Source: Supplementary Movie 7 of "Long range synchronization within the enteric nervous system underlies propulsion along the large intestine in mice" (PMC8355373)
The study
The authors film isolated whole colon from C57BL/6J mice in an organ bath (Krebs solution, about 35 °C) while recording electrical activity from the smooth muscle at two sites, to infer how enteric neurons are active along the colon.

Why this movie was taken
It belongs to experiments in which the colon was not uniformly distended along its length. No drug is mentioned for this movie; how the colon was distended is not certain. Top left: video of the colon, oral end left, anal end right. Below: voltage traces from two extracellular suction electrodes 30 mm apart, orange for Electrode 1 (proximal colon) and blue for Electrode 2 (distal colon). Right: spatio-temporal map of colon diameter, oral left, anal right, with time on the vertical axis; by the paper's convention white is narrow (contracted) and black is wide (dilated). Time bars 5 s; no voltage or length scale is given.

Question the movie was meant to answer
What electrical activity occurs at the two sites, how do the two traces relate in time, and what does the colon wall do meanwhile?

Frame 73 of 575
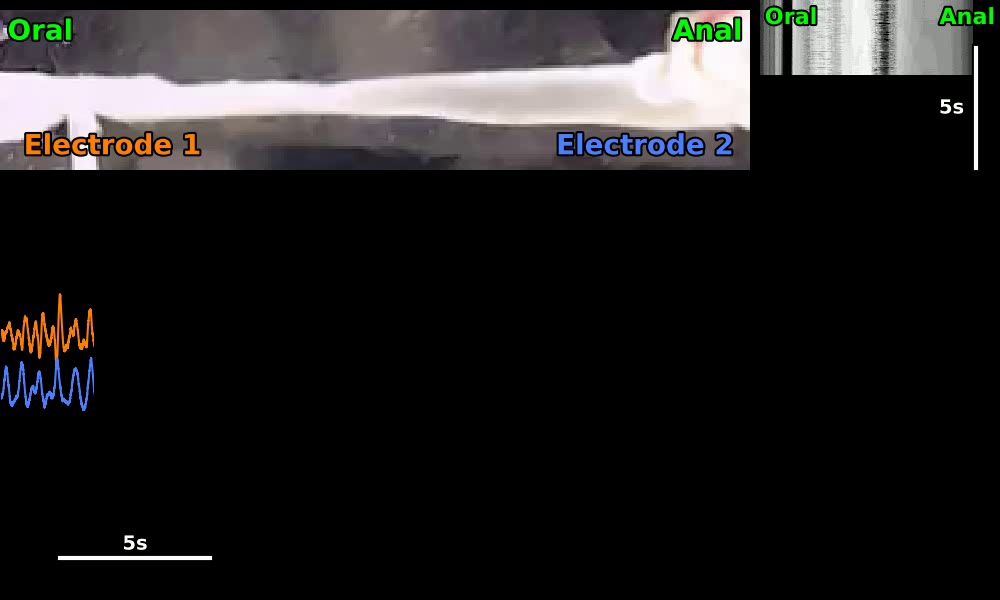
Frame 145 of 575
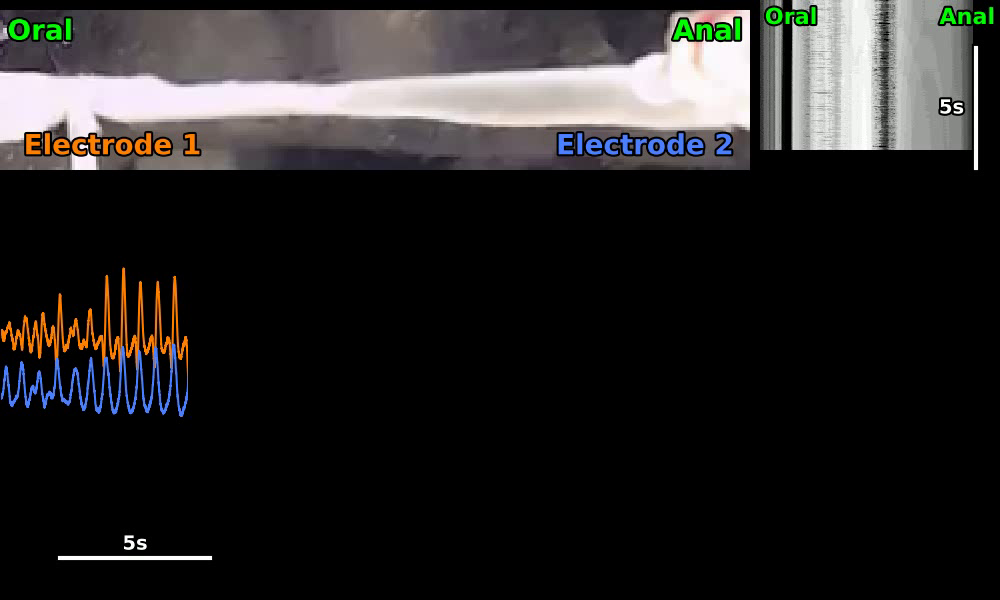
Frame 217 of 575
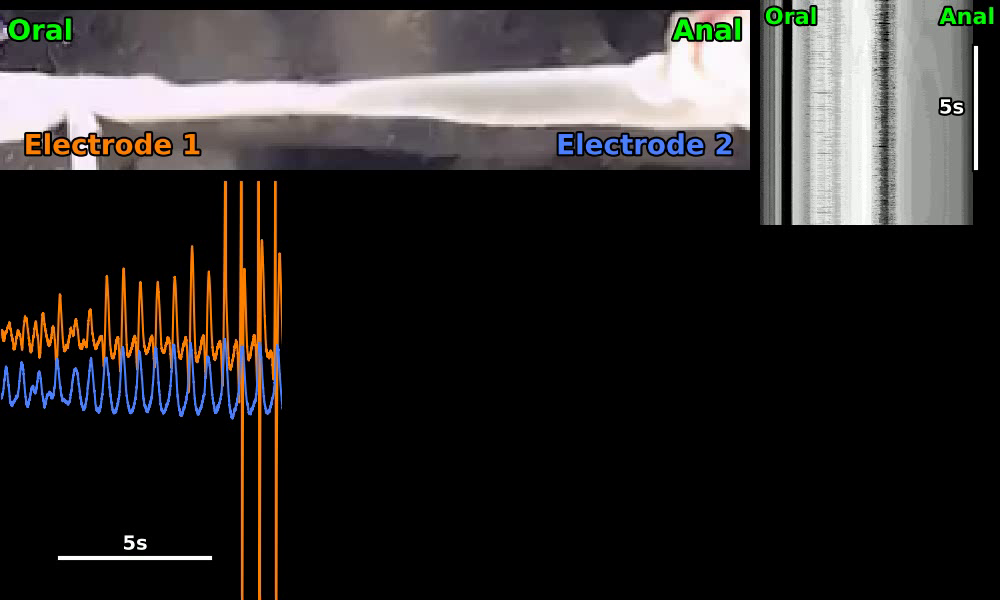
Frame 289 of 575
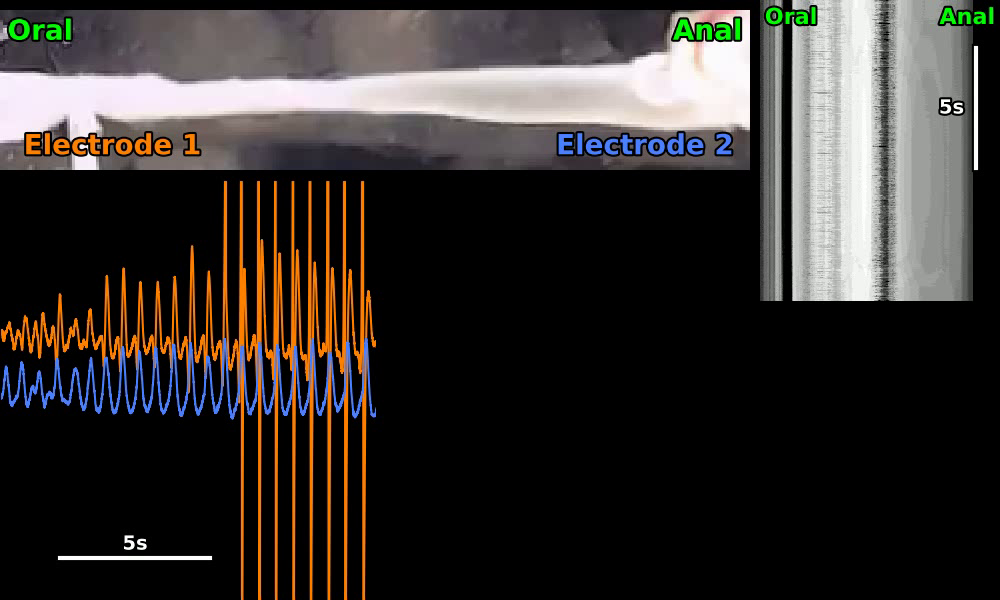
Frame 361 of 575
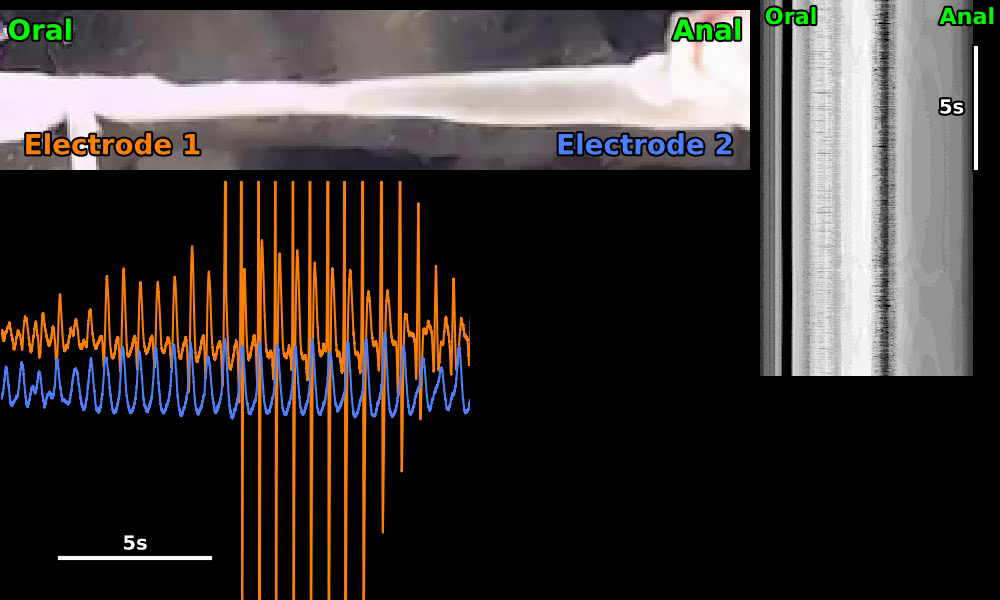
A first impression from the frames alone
One-to-one rhythm held across segments of very different calibre, with no travelling contraction. Seen: main peaks pair one-to-one over about the first 21 s, with offsets of 0.2 s or less, although one site is narrow and the other about 1.7 times wider, and no constriction crosses the wall between them. Inference: an offset of 0.1 s over 30 mm, if it were conduction, would mean about 300 mm/s, and near-zero offsets would mean more. That makes a contraction wave an unlikely carrier and points to a long-range or distributed enteric drive that does not need uniform stretch. The rhythm, the local spiking and the wall movement may therefore be separable outputs.

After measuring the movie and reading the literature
Two gut sites keep one shared rhythm
In one filmed burst, a narrow stretch and a wider stretch of isolated mouse colon 3 cm apart beat electrically one-for-one for 33 beats (about 19 seconds) although no squeeze travelled between them, which is the result the authors made this movie to show.

What could not be tested comes first. This movie has no nerve block, no cut plexus and no off-tissue electrode, so the cause of the shared rhythm is inferred. One test also went against a strong reading: the phase locking in this single burst is no tighter than in two rhythms that merely slow down together (p = 0.30).

The observation itself is real. When the main proximal peaks are chosen without reference to the distal trace, each of 33 distal cycles from 2.4 to 21.2 s contains exactly one, with offsets of -0.06 to +0.19 s. There are 16 further small proximal peaks that have no partner. Both sites slow from about 0.52 to 0.66 s per cycle, and beat-to-beat intervals still correlate once that trend is removed (r = 0.41, p = 0.008). That correlation is the better evidence for coupling. Locking fades when the burst ends.

No wave crosses the wall. Width changes by only 2-3 px in five regions, while a similar measure on Movie 5 finds up to 41 px as a contraction passes. The colon sways as a whole every 10-12 s, and the video is not looped.

The first reader's speed argument fails. The distal peak begins about 0.03 s ahead and ends 0.11-0.15 s behind, even with spikes filtered out. A signal conducted at a fixed speed would not change sign.

The best explanation is the authors': enteric nerves deliver a ~2 Hz drive to both regions, and only the proximal muscle spikes. In rod-distended colon, coordination survives nicardipine. In tetrodotoxin, coherence shows no significant increase beyond 7 mm, and the 30 mm example has no 2 Hz band. Nobody tried tetrodotoxin in the half-distended state in what I read. Whether the drive is one command or coupled local generators stays open.

None of this is new. The movie legend states synchronized potentials over 30 mm, contracted proximal and distended distal colon, and no propagating contraction. The Results count three mice. Supplementary Fig. 4 plots coherence and time alignment, Supplementary Fig. 5 notes suppressed distal spikes, and Fig. 3e already shows the lag drifting through zero in another recording. The nearest other paper I opened, PMC7418536, reports the same 2 Hz rhythm without dynamic mechanical activity, in nerve trunks. The pattern repeats in two further recordings, one of them non-uniformly distended. Only beat-by-beat numbers for one burst are added.

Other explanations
1. Two separate oscillators with nearly equal rate and the same slowing, about 5%. For: lag drifts; locking not beyond trend-preserving shuffle, p = 0.30. Against: detrended intervals correlate, p = 0.008; coherence above all time shifts; the paper's many events (122 at 30 mm in Krebs).
2. Crosstalk or a common bath signal, about 3%. For: near-zero lag early; blue column extent slightly larger at orange spikes (median 24, elsewhere 11, 95% 31 px), possibly the EJP upstroke. Against: no clear spike copy in blue, lag drift. No off-tissue reference exists.
3. Myogenic/ICC conduction, about 3%. For: TTX leaves ~1 Hz activity coherent to 7 mm. Against: no 2 Hz band, no significant rise at 14-30 mm.
4. Contraction wave or fluid movement, about 1%. Against: width stable within 2-3 px, no block at the rhythm; persistence in nicardipine.
5. Movement artefact, below 1%: sway is 10-12 s.

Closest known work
PMC8355373 (source, opened): same experiment, finding and explanation, including a time drift between sites. Left as new: only cycle-by-cycle numbers for this burst.
PMC7418536 (opened by passages), nearest other paper: mouse colon, ~2 Hz synchronized bursts in viscerofugal and sympathetic neurons during motor complexes without dynamic mechanical activity; differs in recording nerve trunks, not two muscle sites across a calibre step.
PMC11937701 (opened by passages): later calcium imaging did not find all myenteric neurons synchronous at 2 Hz and suggests muscle signal contaminated the earlier imaging; it speaks to which neurons drive the rhythm.
Spencer, Hibberd, Travis 2018 J Neurosci: cited in those papers, not opened.

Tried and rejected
Looped video: suspected from width patterns recurring near 11 and 21 s; match lags vary, so it is slow sway. ~2 Hz edge flicker: threshold quantisation; no block coheres beyond shifts. Biased nearest-peak pairing replaced by an independent one. Phase-locking R as proof of coupling: dropped, p = 0.30 against trend-preserving shuffle. Spike-triggered crosstalk test is weak because steep EJP upstrokes widen the line. Drift as a new finding: dropped on seeing Fig. 3e. The time bar in Supplementary Fig. 4g disagrees with Supplementary Fig. 5d for the same waveform and is probably mislabelled. First call failed on a missing library.

